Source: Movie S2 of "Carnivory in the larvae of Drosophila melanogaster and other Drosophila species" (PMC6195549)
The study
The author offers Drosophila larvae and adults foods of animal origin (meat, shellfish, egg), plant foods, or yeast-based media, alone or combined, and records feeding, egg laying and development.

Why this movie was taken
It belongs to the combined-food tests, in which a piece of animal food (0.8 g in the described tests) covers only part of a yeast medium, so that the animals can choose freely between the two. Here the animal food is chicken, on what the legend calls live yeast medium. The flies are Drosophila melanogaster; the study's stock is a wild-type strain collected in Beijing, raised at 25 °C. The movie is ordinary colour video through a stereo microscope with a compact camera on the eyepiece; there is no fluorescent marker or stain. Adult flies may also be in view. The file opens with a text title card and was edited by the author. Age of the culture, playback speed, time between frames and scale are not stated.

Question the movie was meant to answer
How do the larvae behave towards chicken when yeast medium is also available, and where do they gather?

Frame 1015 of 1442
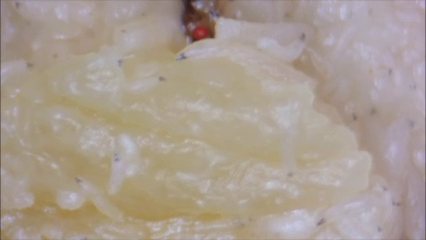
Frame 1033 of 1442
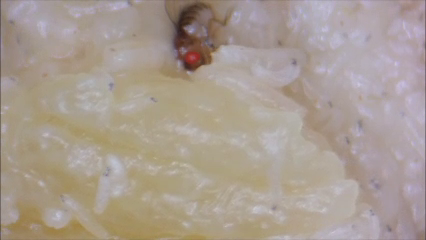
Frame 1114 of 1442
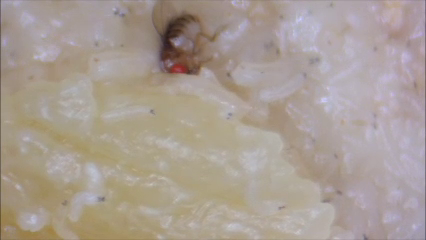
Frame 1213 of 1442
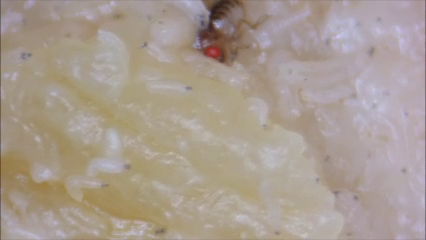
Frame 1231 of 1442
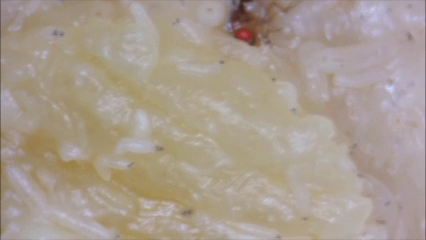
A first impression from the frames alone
A motionless adult beside the meat, with larvae crawling over its face, may be trapped, dead or even a third food. Seen: the adult keeps its head at the margin and its visible legs in the same bent pose wherever it is in view. It holds still while a larva swings across its face, later partly covers its eye, and others press on its head. Its head shifts only slightly, as pushing larvae could cause. A similar eye is at the margin at frame 214, so the fly may have been there from the first culture frame. Established: a healthy adult usually withdraws from or brushes off contact, and Drosophila larvae can feed on carcasses. Inference: the fly is stuck, moribund or dead, and some larvae gathered there may be drawn to it or its leaking fluid. Quiet drinking remains possible.

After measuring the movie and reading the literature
A still fly among feeding maggots, perhaps dead
One adult fly at the edge of the chicken keeps the same pose while maggots push against its face, so it may well be dead, dying or stuck, but this was not tested, nothing shows that the maggots are drawn to it or eating it, and the paper already reports that larvae regularly eat dead adults.

The decisive tests cannot be run on this clip: nobody touches the fly, its mouthparts are not resolved, no gut contents are marked, and there is no bare-rim control. My one attempt to count larvae near the fly failed its own check. What follows concerns one fly in one movie.

Seen: the adult at the chicken's edge holds one pose. With the abdomen aligned, the eye wanders by about half a pixel (SD), and the hind leg stays within a two-pixel range in both stretches where the body is visible. Frame 1399 aligned to frame 1060 shows both visible legs bent the same way. Larvae cover the lower eye more than once, and dark larval ends move beside the face. No step, wing flick or grooming was seen in the kept frames. A foreleg measurement in the middle stretch is unstable because larval parts lie over it.

How unusual is that for a living fly? In Movie S1, none of four live-fly runs kept a patch correlation above 0.76 over about 90 frames (minima 0.42 to 0.75). Three carcasses in Movie S3 stayed at or above 0.914. The Movie S2 fly lies between 0.874 and 0.969, depending on the box. Two results weaken this. Two of the four live runs stayed at the same place on the meat for 80 frames, changing mainly in wings and abdomen, so staying put is normal for a feeding fly. The Movie S1 meat itself fell to 0.77, so some of the difference is focus.

I infer that the fly is dead or dying (about 60%) or stuck (about 15%); quiet drinking keeps about 25%. The cause is untested. Its bright eye and intact look mean that, if dead, it is fresh.

That larvae gather there for the fly or its fluid is not shown (about 15%). Larvae line the margin and cover the medium, and no wound or coloured gut is visible. The source paper says larvae open the underside of the abdomen first; the visible abdomen here looks intact.

The paper already makes the general point: adult carcasses are a regular larval food on yeast and animal-food media, with two movies and Fig. 5c. I opened all six figures and the legends; none mentions this fly. PMC4585850 reports carcass feeding in starved larvae, but finds that well-fed larvae gather more at cornmeal than at a carcass. What remains is a bystander, probably lifeless, consistent with what the author already describes.

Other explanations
1. Live fly quietly drinking at the rim, about 25% (raised after). For: two of four live S1 runs stayed within about 1.5 px of one place for 80 frames; adults do feed on meat (Fig 1a, Fig 2d, S1). Against: 4 of 4 live runs still lost patch correlation through wing or body changes; the S2 fly did not visibly react to contact with its eye. 2. Larvae gather at the fly as food or for leaking fluid (a separate claim), about 15%. For: S3 and S4 show carcass feeding; dark larval ends move beside the face. Against: no wound, ingestion or gut pigment seen; larvae are dense along the margin and over the medium; the paper says the ventral abdomen is opened first and the visible abdomen looks intact; no enrichment was measured. 3. Frozen or repeated frames: under 2%; only black title frames repeat.

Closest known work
Nearest: PMC6195549 (source, opened): same species, adult carcasses as a regular larval food on yeast and animal-food media; it does not mention this fly. PMC4585850 (passages opened): starved larvae eat intact adult carcasses, with eye pigment in the gut, while well-fed larvae aggregated more at cornmeal than at a carcass. PMC6257210 (passages opened): larvae disperse to and eat clean or virus-infected adult carcasses. Left as new: only one motionless adult at a meat margin, with no demonstrated feeding on it; nothing of general weight.

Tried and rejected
Larval-density count: the detector missed many spots visible by eye and fired on borders and on the fly. It gave near/far 0.22/0.13 per 10,000 px in the middle stretch and 2.22/0.09 late; nominally higher near the fly, but not used in either direction. Colour of the amber wet patch by the head: only one comparison finished before the script stopped (163,143,129 against 157,140,113 in a crevice); it cannot identify a fluid. Fly drift relative to chicken in 1081-1189: unreliable match. My first control used only one live fly and one carcass; adding live runs showed that staying in place is not diagnostic, so I lowered the probability of death. Searches for adults trapped by larval crowding found nothing relevant.

